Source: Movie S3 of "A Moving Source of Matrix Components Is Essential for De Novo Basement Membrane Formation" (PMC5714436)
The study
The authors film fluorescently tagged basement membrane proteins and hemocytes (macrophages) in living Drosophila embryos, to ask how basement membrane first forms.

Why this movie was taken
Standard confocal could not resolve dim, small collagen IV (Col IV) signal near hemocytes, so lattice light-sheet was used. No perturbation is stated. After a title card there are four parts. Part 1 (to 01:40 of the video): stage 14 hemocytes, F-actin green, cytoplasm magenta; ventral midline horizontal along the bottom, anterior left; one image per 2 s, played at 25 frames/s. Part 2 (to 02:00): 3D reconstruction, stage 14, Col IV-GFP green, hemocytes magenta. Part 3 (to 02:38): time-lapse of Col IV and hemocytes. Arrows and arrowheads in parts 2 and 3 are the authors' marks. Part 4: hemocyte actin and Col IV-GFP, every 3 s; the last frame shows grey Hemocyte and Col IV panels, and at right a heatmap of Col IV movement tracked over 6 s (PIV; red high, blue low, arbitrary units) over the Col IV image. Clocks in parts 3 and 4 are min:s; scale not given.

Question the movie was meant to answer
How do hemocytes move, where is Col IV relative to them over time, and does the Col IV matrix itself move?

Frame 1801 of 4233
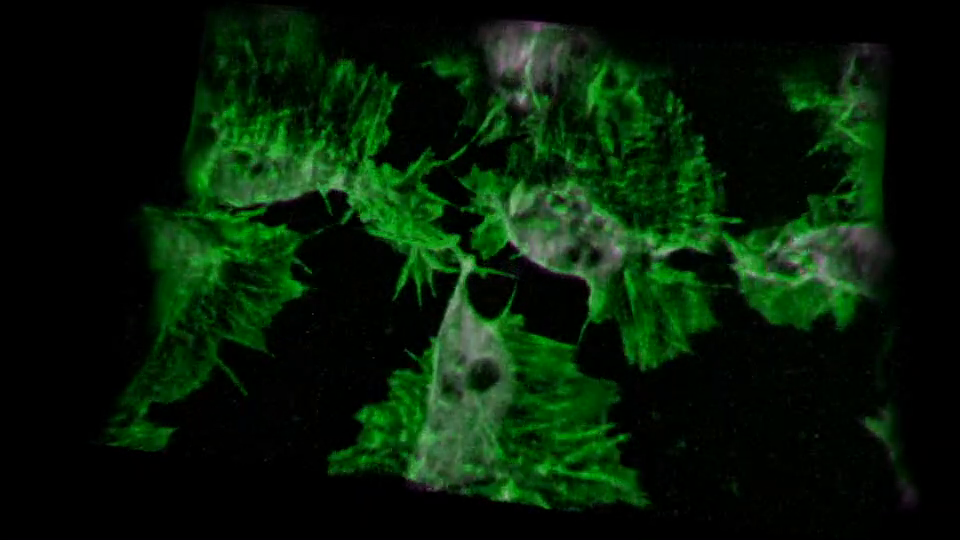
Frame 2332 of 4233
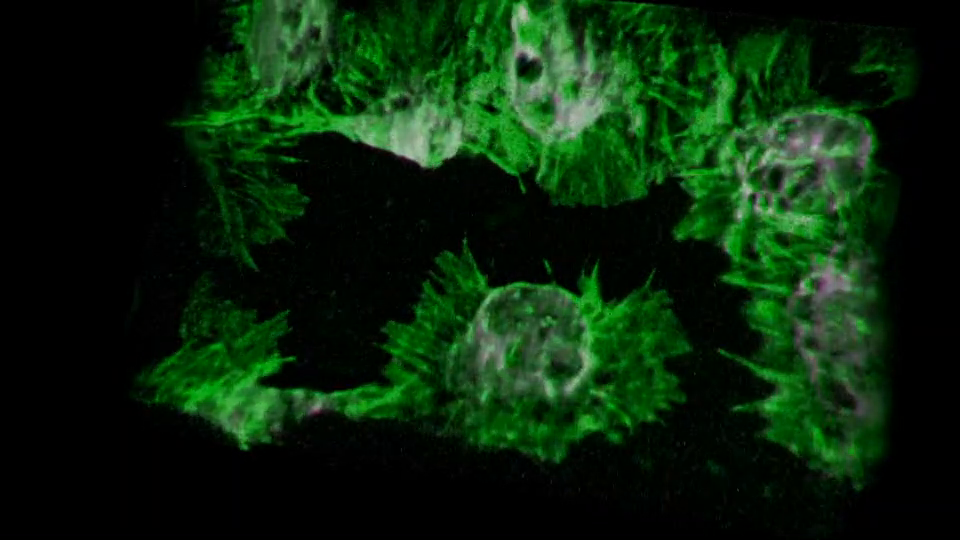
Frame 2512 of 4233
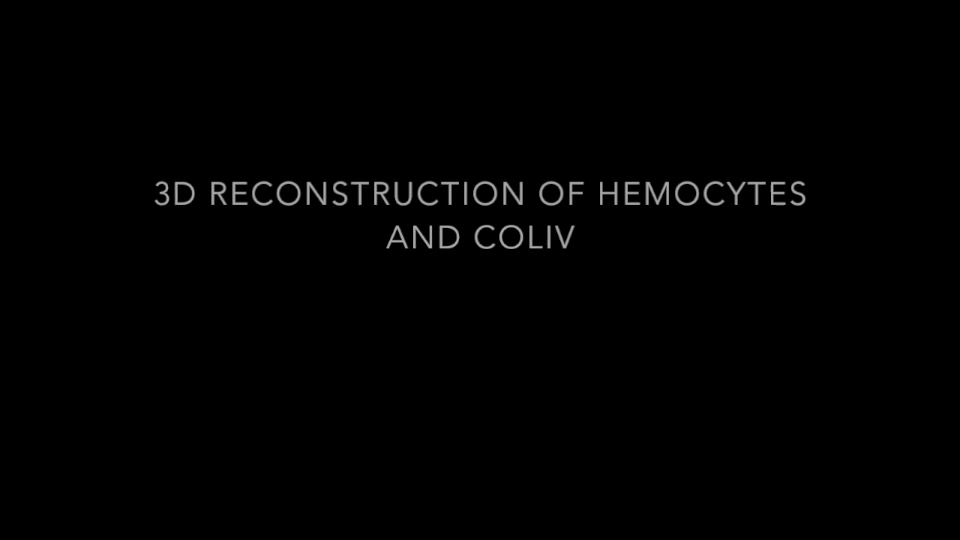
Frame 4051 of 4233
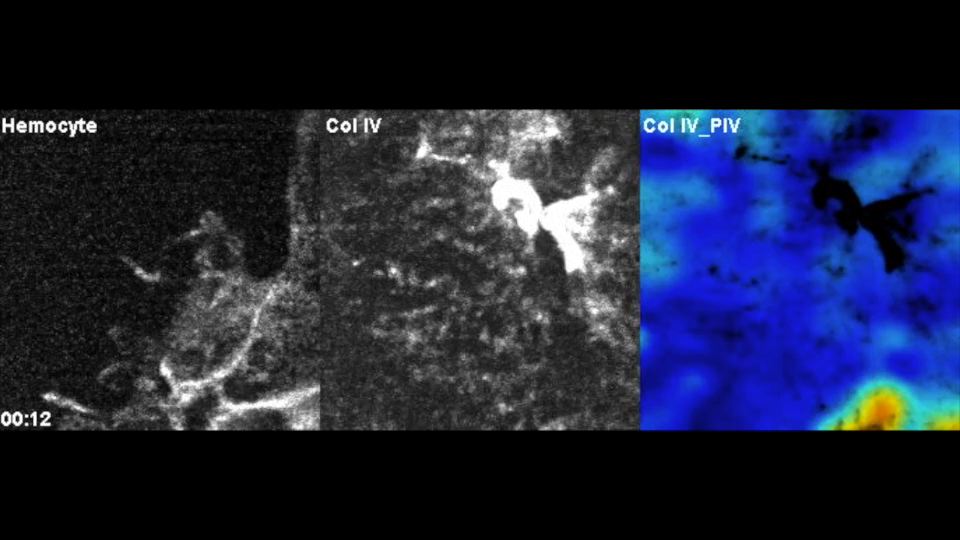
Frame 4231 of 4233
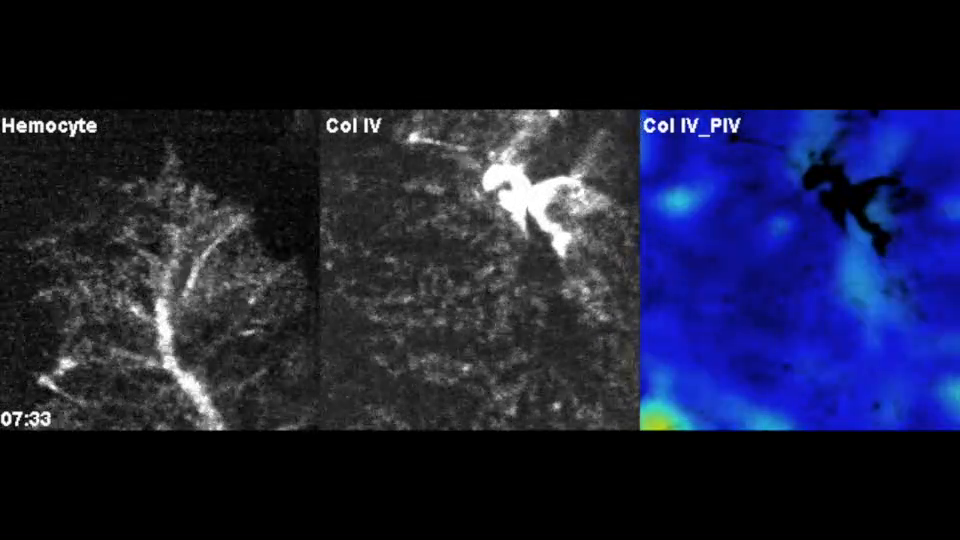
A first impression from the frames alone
Matrix beside the cell shifts and springs back within about 2 min, away from the main actin bundle. As recorded in note 9, the accumulation and nearby fine Col IV shift together by about 3–4% of the field while farther Col IV hardly moves, then mostly return as an adjacent process withdraws. Recoil suggests an elastic network even at this early stage. The direction does not fit simple pulling toward the strongest bundle; pushing, pull from a dim process, or motion of underlying tissue are alternatives (inference).

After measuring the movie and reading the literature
Collagen shifts and returns once; cause untested
In one recording of one fly embryo, newly laid collagen beside a migrating macrophage slid about 3% of the view and came most of the way back once, but collagen with no detectable cell over it partly did the same, and the movie cannot tell cell pulling and elastic recoil from movement of the tissue underneath.

The decisive tests, a tissue marker, depth data, a laser cut and more cells, cannot be run here, so the cause is untested. The count is one complete out-and-back swing, in one sequence of one cell.

Seen: as a hemocyte spreads on the nerve cord, collagen IV in the right half of the panel slides about 10 px left (3% of the field) between 0:12 and 1:27 and is within 2 px of its start at 2:24, by chained tracking and by matching the clump directly to the first frame. Lower-left collagen moves little, giving a real step, and the tracker recovers a built-in step. 

Two results favour a force from the cell. The shift falls from about 12 px low in the block, nearest the cell body, to 3 px at the top, and the return falls in the same way. Relative to an apparently cell-free region at top left, the block still moves 5 px and returns to 1 px.

Three speak against simple recoil. That cell-free region itself slides 6.8 px and returns, so about half the excursion is shared; this partly meets the first reader's own refuter. The block does not settle but leaves again, -6.7 px by 3:03. The large right-hand arm withdraws while matrix moves out, not back; only a thin strand leaves during the return.

How much is shared depends on the step: with regions weighted equally, one translation explains 67% of the motion overall, 84-88% of two large early steps, but 25% of the 0:48 step and under 10% of two late ones. The lower left is not correlated with the right block. Shared motion could be tissue, or matrix dragging its neighbours. Tip actin makes a similar excursion, which fits either. The main bundle does not follow the matrix over the movie.

I put shared tissue movement of at least equal size at 45%, mainly traction at 35%, sliding layers or tilt at 15%. Elasticity cannot be told from a cell that reverses its pull.

The source paper reports the deformation as PIV magnitude and attributes it to traction, with no drift correction described. Nearest opened work concerns nerve cord motion with Col IV assembly and recoil of hemocyte actin. What remains new is one return, in one cell. Two other lattice sequences were not adequate controls.

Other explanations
(a) Hemocyte traction mainly, with return by recoil or by change of pull: about 35%. For: local residual of 5 px that returns to 1 px, decay away from the cell, step beneath the lamella, source PIV. Cell-tip actin goes -7 px (1:27) and returns to +1 (2:24), Col IV in the same window -9 and -4; this fits gripping or being carried. Against: a region with actin at background makes about two thirds of the excursion, no rest position, release of the large arm mistimed. Elastic recoil as such is not separated from the cell reversing its pull.
(b) Layers or segments at different depth sliding, or tilt in a projection: about 15%. For: sharp boundary; top blob moves oppositely in direct tracking (+4 to +8 px), though its wider region gives about -2 to +2 when chained. This blob also lies in the rows where decay was measured, so part of the decay could be another layer. No depth data.
(c) Main actin bundle pulling or pushing: about 3%. Bundle and matrix steps uncorrelated over the movie (r=-0.03, p 0.57), 0.36 in the early minutes.
(d) Display or tracking artefact: about 2%; fixed panels, synthetic step recovered.

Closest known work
Nearest opened: PMC5714436 (source): same recording and same matrix deformation, attributed to traction. Left as new: one return of the matrix within about 1 min of its peak, and that a cell-free region shares part of it. 
PMC10390342 (opened, passages; Dev Cell 2023): nerve cord condensation and Col IV assembly, with tissue motion by PIV; same tissue and matrix, but long-range motion over development, not a minute-scale return. It reports no oscillation in the first phase, unlike Karkali 2022 (cited there; not found in search, not opened). 
PMC4398973 (opened, passages; Cell 2015): hemocyte actin under tension recoils after separation or laser cut; cell actin, not matrix. 
PMC11802916 and PMC6478854: search listings only, not opened.

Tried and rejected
My first statement that the block moves without decay away from the cell is withdrawn: a check shows decay by row. My claim of a second equal excursion is withdrawn. The median-based 70-79% for two steps leaned on the large right block; equal-weight figures are now used, and low steps are given. 
Rotation hardly improves on translation, but an affine fit does in several steps, for example residual 1.84 to 1.35 px at 0:48, so there is real deformation. Fine puncta near the cell could not be followed against the first frame (correlation 0.3-0.4 within about a minute). PIV colours: unsigned and noisy. Part 3 and Pvf2 sequence: inadequate controls; first Pvf2 interval had 2 points. One script returned nothing and was rerun. Reopening the main movie for skipped frames was refused.

